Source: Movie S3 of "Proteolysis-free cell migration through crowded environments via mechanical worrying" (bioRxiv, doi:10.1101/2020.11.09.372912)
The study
The authors embed rounded, blebbing melanoma cells in dense but soft fibrous collagen I gels (stiffness about 1 kPa), image them by high-resolution 3D light-sheet microscopy far from any stiff surface, and examine how the cells interact with the matrix and what signalling is involved.

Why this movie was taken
It is part of the basic description of a cell and the collagen around it; no drug treatment is stated. It is a single slice from light-sheet volumes, in one panel. Green is GFP-AktPH, a biosensor for PI3K products that is enriched at membrane where they are present; it also shows the cell body. Red is fluorescently labelled collagen (labelling in the gels is sparse, so not every fibre need be visible). The exact melanoma line is not stated for this movie. The printed clock (MM:SS) runs from 00:00 to 02:15 over 10 frames, about 15 s apart if evenly spaced. No scale bar is visible; such cells average about 20 µm across.

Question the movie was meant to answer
How do the cell surface and the surrounding collagen behave over time, and does this differ around the cell?

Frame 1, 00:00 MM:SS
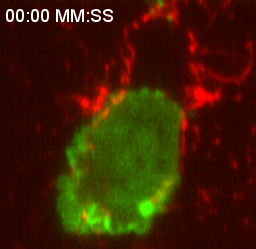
A melanoma cell sits in a soft collagen I network and pushes against it with blebs, the rounded bulges that form where pressure inside the cell drives membrane off or through the actomyosin cortex. In other blebbing cells, actin then reassembles under the bulge and myosin pulls it back, typically within a minute or so, so frames about 15 s apart should catch parts of that cycle. GFP-AktPH binds PI3K products (PIP3 and PI(3,4)P2), so local enrichment suggests where PI3K signalling is high, although thick or folded membrane can also brighten it. The movie can test whether blebs move or gather fibres, and whether they do so equally all round the cell.

The cell is already asymmetric. Blebs crowd one end and the adjoining flank, where the biosensor is concentrated in several intense patches, while the opposite end has only small bumps and weak signal. Collagen lies between the blebs and within the cell outline there, so fibres may be trapped in clefts or taken up; one slice cannot separate these. The smoother end faces a pocket without labelled collagen, walled by fibres, with dense collagen at the cell's shoulders. The pocket may be space the cell cleared or vacated, but sparse labelling and a single time point leave that open.

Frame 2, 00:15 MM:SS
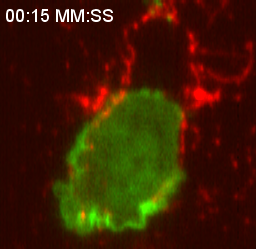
The cell remodels its blebbing end within 15 s while its opposite end barely moves, which fits bleb turnover driven by pressure and myosin contraction. A small bulge now projects from the corner where the blebbing end meets the flank, while the neighbouring membrane has drawn in slightly. Further up that flank, separate bumps have given way to a smoother contour, and the opposite flank bulges out beyond its collagen.

The biosensor patches change shape but stay in the same regions. The most intense one goes from round to irregular, spreading along the membrane beside the collagen streak. PI3K signalling there may therefore outlast individual blebs, though persistent membrane folds could look similar.

Collagen moves far less than membrane: the fragments inside the outline shift little, and the pocket walls and shoulder bundles hold their places. Blebs are probably pushing around fibres that stay put over this interval; any slow gathering of matrix would need longer to show.

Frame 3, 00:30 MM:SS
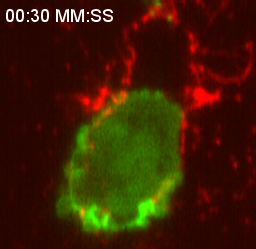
Blebs are turning over at the active end and along its flank within 15 s, while the smooth end stays nearly still. The corner bulge has partly withdrawn, leaving a rounded, dim lobe outside a thin, biosensor-lined membrane. Myosin-driven retraction probably explains this, though the lobe could also have moved through the slice. Across the blebbing end, a small bulge has filled the notch beside the most intense patch. Further up the flank, one broad protrusion has drawn in, leaving a compact bump above it, and the bulge on the opposite flank has receded slightly.

The biosensor patches have enlarged and brightened where they were, at the bases of blebs rather than on the dim lobe. That fits PI3K signalling sustained at these sites, but membrane stacked in clefts could add brightness.

Collagen touching the cell is not quite still. As the corner membrane withdraws, the bright fragment moves toward the cell interior by roughly 0.4 µm (taking the cell as about 20 µm across), and the strand along the flank's shoulder also creeps inward, while distant fibres hold. The retracting bleb may tug the fragment, although a fibre tilting through the slice could look similar. The fragment now sits where the dim lobe meets the body, which favours fibres caught between blebs over uptake, at least for that one.

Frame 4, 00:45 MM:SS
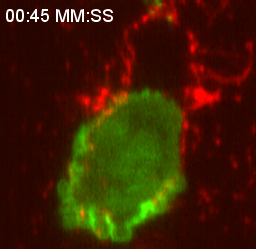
The cell pushes out new blebs at its active end, probably because cytoplasm under pressure flows through weak spots in the cortex. Between the two groups of biosensor patches, where thin membrane spanned the gap at 00:30, a rounded bleb now projects, joined to the cell body through a neck. The dim lobe at the corner has expanded too, spreading up the flank and outward, and the opposite flank bulges again. Beside the most intense patch, membrane has instead drawn in, leaving a smoother outline. The smooth end shows only slight changes in its small bumps.

The biosensor patches have narrowed into stripes, some lining the neck of the new bleb, while its rim and the corner lobe stay dimmer. PI3K products may be concentrated at bleb bases and sparse on newly expanded membrane, although membrane seen edge-on in clefts would also look bright.

The bright collagen fragment slips back outward by no more than about 0.2 µm, a small part of its earlier inward shift, yet membrane now extends well beyond it. Blebs therefore seem to expand around the fibre rather than carry it with them, and this interval shows no inward pulling.

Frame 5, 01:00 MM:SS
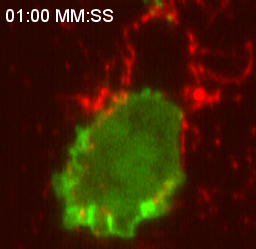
The cell swells its flank while partly reshaping the blebs at its end. Just above the corner, the lobe that was smooth at 00:45 has pushed out by up to about 1.4 µm (for a cell about 20 µm across) into a squarish bulge, separated by a notch from a blunt corner. Pressure on weakened cortex probably drives the swelling; the notch may mark a place where membrane stays held to cortex or fibre. The rounded bulge higher on the flank has become jagged, which may mean that cortex there has reassembled and is being pulled back. The bleb between the patches is still out, but its neck has widened and its tip flattened.

The biosensor has brightened on the corner lobe around the trapped collagen fragment, and the most intense patch has gathered into a compact block. PI3K products may build up there, but folding membrane would also concentrate the signal.

A thin collagen fibre now shows clearly along the base of the flank bulge, running toward the trapped fragment. That fragment therefore probably belongs to a longer fibre passing between bleb necks and the cell body, which favours trapping over uptake. The fragment itself hardly moves. At the smooth end, only the tiny bumps change.

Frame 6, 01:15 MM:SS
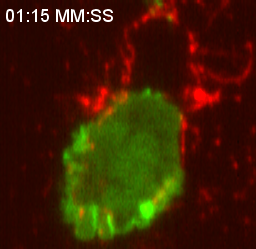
The cell withdraws the flank bulge that swelled at 01:00 while pushing out blebs beside it. The squarish bulge has drawn back by about 1.5 µm to a nearly straight edge, so expansion reversed within 15 s; myosin pulling on rebuilt cortex is the likely cause. The bleb between the patches has lost its squared tip, and membrane below the most intense patch has bulged into the adjoining notch. Near the corner, two smooth, dim lobes now extend outward around the biosensor stripes, probably fresh expansions, and a small bump has emerged higher on the flank.

The biosensor has dimmed around the trapped collagen fragment and in the nearby stripe, so its brightening there was short-lived. The most intense patch persists and has rounded up, suggesting longer-lasting PI3K signalling or a stable membrane fold.

The trapped fragment barely moves, and the thin fibre leading to it still runs along the flank, now just inside the straightened edge. The bulge thus inflated and collapsed across this fibre without visibly dragging it far. The smooth end and pocket walls remain nearly unchanged, so the asymmetry in surface activity persists.

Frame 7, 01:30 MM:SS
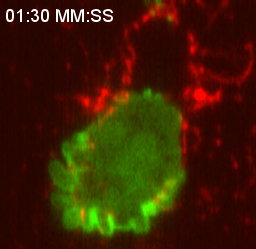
The cell has re-inflated the flank it had just retracted. Where the edge was nearly straight at 01:15, two broad, smooth blebs now bulge outward with a cleft between them, probably because pressurised cytoplasm broke through newly weakened cortex. The same stretch has thus gone from bulge to retraction to bulge within about 30 s. Meanwhile the lobes at the blebbing end have shortened, the membrane between the patches has flattened into a thin sheet, and the bulge below the most intense patch has enlarged.

The biosensor is dim on the new flank blebs but has brightened and thickened in the stripes beside the shortening lobes. This again fits PI3K products building up as blebs age, or membrane bunching as it retracts. The most intense patch has become irregular but stays put.

Collagen at the bleb bases hardly moves. The larger flank bleb reaches a faint fibre outside without clearly displacing it. The smooth end remains quiet.

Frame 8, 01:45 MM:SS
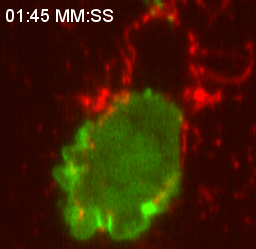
The cell switches the site of expansion from its flank to its blebbing end. Both smooth flank blebs of 01:30 have shrunk, the lower one to a thin remnant and the larger to a pointed lobe, so myosin probably began pulling them in within about 15 s. Meanwhile, the thin sheet between the patches has swelled into a broad bleb and the corner lobe has rounded outward. Cytoplasm squeezed from retracting blebs may help inflate these, although local cortex weakening alone could do so.

The biosensor brightens at the base of the shrinking flank bleb and stays dim across the new expansions, again fitting PI3K products or folded membrane accumulating as blebs age. Its two stripes have thinned and now line the cleft between the expanding lobes, where edge-on membrane would also look bright. The most intense patch has compacted in place.

A collagen speck remains at that cleft's mouth, and the trapped fragment only tilts slightly, so fibres still sit between blebs without clear inward transport. The smooth end stays quiet.

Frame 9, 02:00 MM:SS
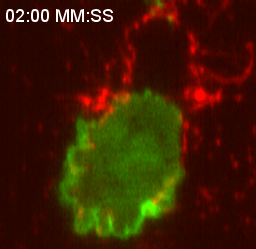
The cell now pulls in most of the blebs it had inflated at 01:45, so retraction follows expansion within about 15 s. The corner lobe has narrowed, bringing its outer edge in close to the trapped collagen fragment. The broad bleb beside it has become angular, with its side drawn in below the most intense patch. Myosin acting on rebuilt cortex probably explains both. The pointed flank lobe has withdrawn as well, while membrane just below it bulges out and the bump nearest the shoulder extends.

The biosensor now lines the straightened edge of the broad bleb, which was dimmer while expanding. Because that edge looks taut, local PI3K-product enrichment seems more plausible there than folding, though edge-on membrane could contribute. The cleft stripes have weakened, and the most intense patch has become an arch in the same place.

Membrane has filled the cleft around the collagen speck, placing it inside the outline with little movement of its own. The trapped fragment does not clearly follow the retracting lobe, and the smooth end stays quiet.

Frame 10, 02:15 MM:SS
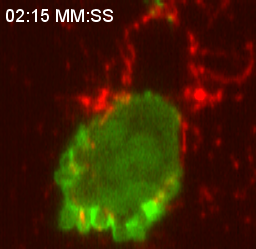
The cell inflates its corner again, only about 15 s after drawing that lobe in. A smooth, dim bleb now extends well past the trapped collagen fragment, probably because pressure found freshly weakened cortex. The broad bleb also advances sideways, filling the notch below the most intense patch by up to about 2 µm with a squarish front. On the flank, the bulge pushes outward while membrane just below it and the bump nearest the shoulder withdraw.

The biosensor brightens in the cleft stripes and gathers into a new patch where the taut edge was at 02:00. That site now lies behind the bleb's front, so the membrane may have ballooned past an edge already rich in PI3K products, or folded there. The most intense patch has filled in without leaving its site.

The trapped fragment brightens, lengthens and shifts outward by roughly 0.5 µm as the corner swells; it may be carried along or be turning into the slice. Over 02:15, collagen touching the cell has shifted by about 0.5 µm, in mixed directions, against about 0.1 µm for distant fibres, so the cell does jostle its matrix. The smooth end has meanwhile crept about 0.6 µm away from the pocket without blebbing, which suggests that the cell body is edging toward its blebbing end.

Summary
The melanoma cell keeps one end in constant bleb turnover. Pressure probably pushes membrane off weak cortex, and actomyosin then pulls it back; neither is labelled here. A necked bleb emerged between the biosensor patches at 00:45. The flank swelled at 01:00, withdrew at 01:15, re-inflated at 01:30 and shrank again at 01:45 while the blebbing end swelled. The corner drew in at 02:00 and expanded once more at 02:15. About four fifths of sizeable edge movements reversed in the next 15 s, so this sampling probably misses parts of some cycles.

AktPH was concentrated in clefts and at bleb bases, about 2 µm behind the edge, and smooth new blebs looked dim. In confined melanoma leader blebs AktPH is likewise high at the base and low at the tip (PMC13364714). However, withdrawing edges were no brighter than advancing ones overall, so the movie does not support a general build-up of PI3K products as blebs age. The brightest patch changed shape but kept its site, consistent with sustained PI3K signalling or a stable fold.

Blebs inflated and collapsed around trapped collagen. From 01:00 a thin fibre was visible along the flank blebs' bases, leading to the brightest trapped fragment.

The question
Surface behaviour clearly differs around the cell. The blebbing end and flank remodel in every interval (best at 01:00–02:15), whereas the smooth end facing the pocket has only tiny bumps. It is not static, though: it crept steadily about 0.6 µm away from the pocket (taking the cell as about 20 µm across), while the pocket's far wall held still. The cell body is therefore probably edging toward its blebbing end, leaving space behind, which makes a vacated tunnel a plausible origin for the pocket.

Collagen movement also depends on place. Fibres touching the cell shifted by about 0.5 µm over 02:15, against about 0.1 µm for distant ones. The strand along the flank's shoulder crept about 0.8 µm inward and toward the smooth end, much of it by 00:30. The trapped fragment moved inward and outward by up to 0.5 µm, sometimes with its bleb (00:30, 02:15) and sometimes not, with no steady inward transport. One slice cannot fully separate these shifts from fibres or cell tilting through it, and 02:15 is too short to show matrix gathering or pocket formation.

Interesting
1. A little biosensor signal sits on collagen at the pocket's far wall in every frame. It could be membrane left by this cell, which the retreat of the smooth end makes more attractive, or part of a neighbour. Low confidence; examine the full volume and film the pocket forming.

2. The strand beside the opposite shoulder is nearly straight at 00:00, but its upper piece swings inward from about 01:00 and is offset from the lower piece by 01:45. The cell may be drawing in, bending or breaking fibres it touches. Low to moderate confidence, since the strand could leave the slice; track fibres in 3D for longer, with and without myosin or adhesion inhibition.

3. Blebs recur beside lasting biosensor patches and trapped fibres. PI3K could help choose bleb sites or instead enlarge blebs that start anyway. In the same study's PI3K-inhibitor movie of another cell, the strong patch fades over about 10 min and the outline beside it smooths while small bumps persist, which favours an effect on size. Whether fibre contact promotes the patches remains a guess; compare AktPH with a neutral membrane marker while perturbing adhesion.

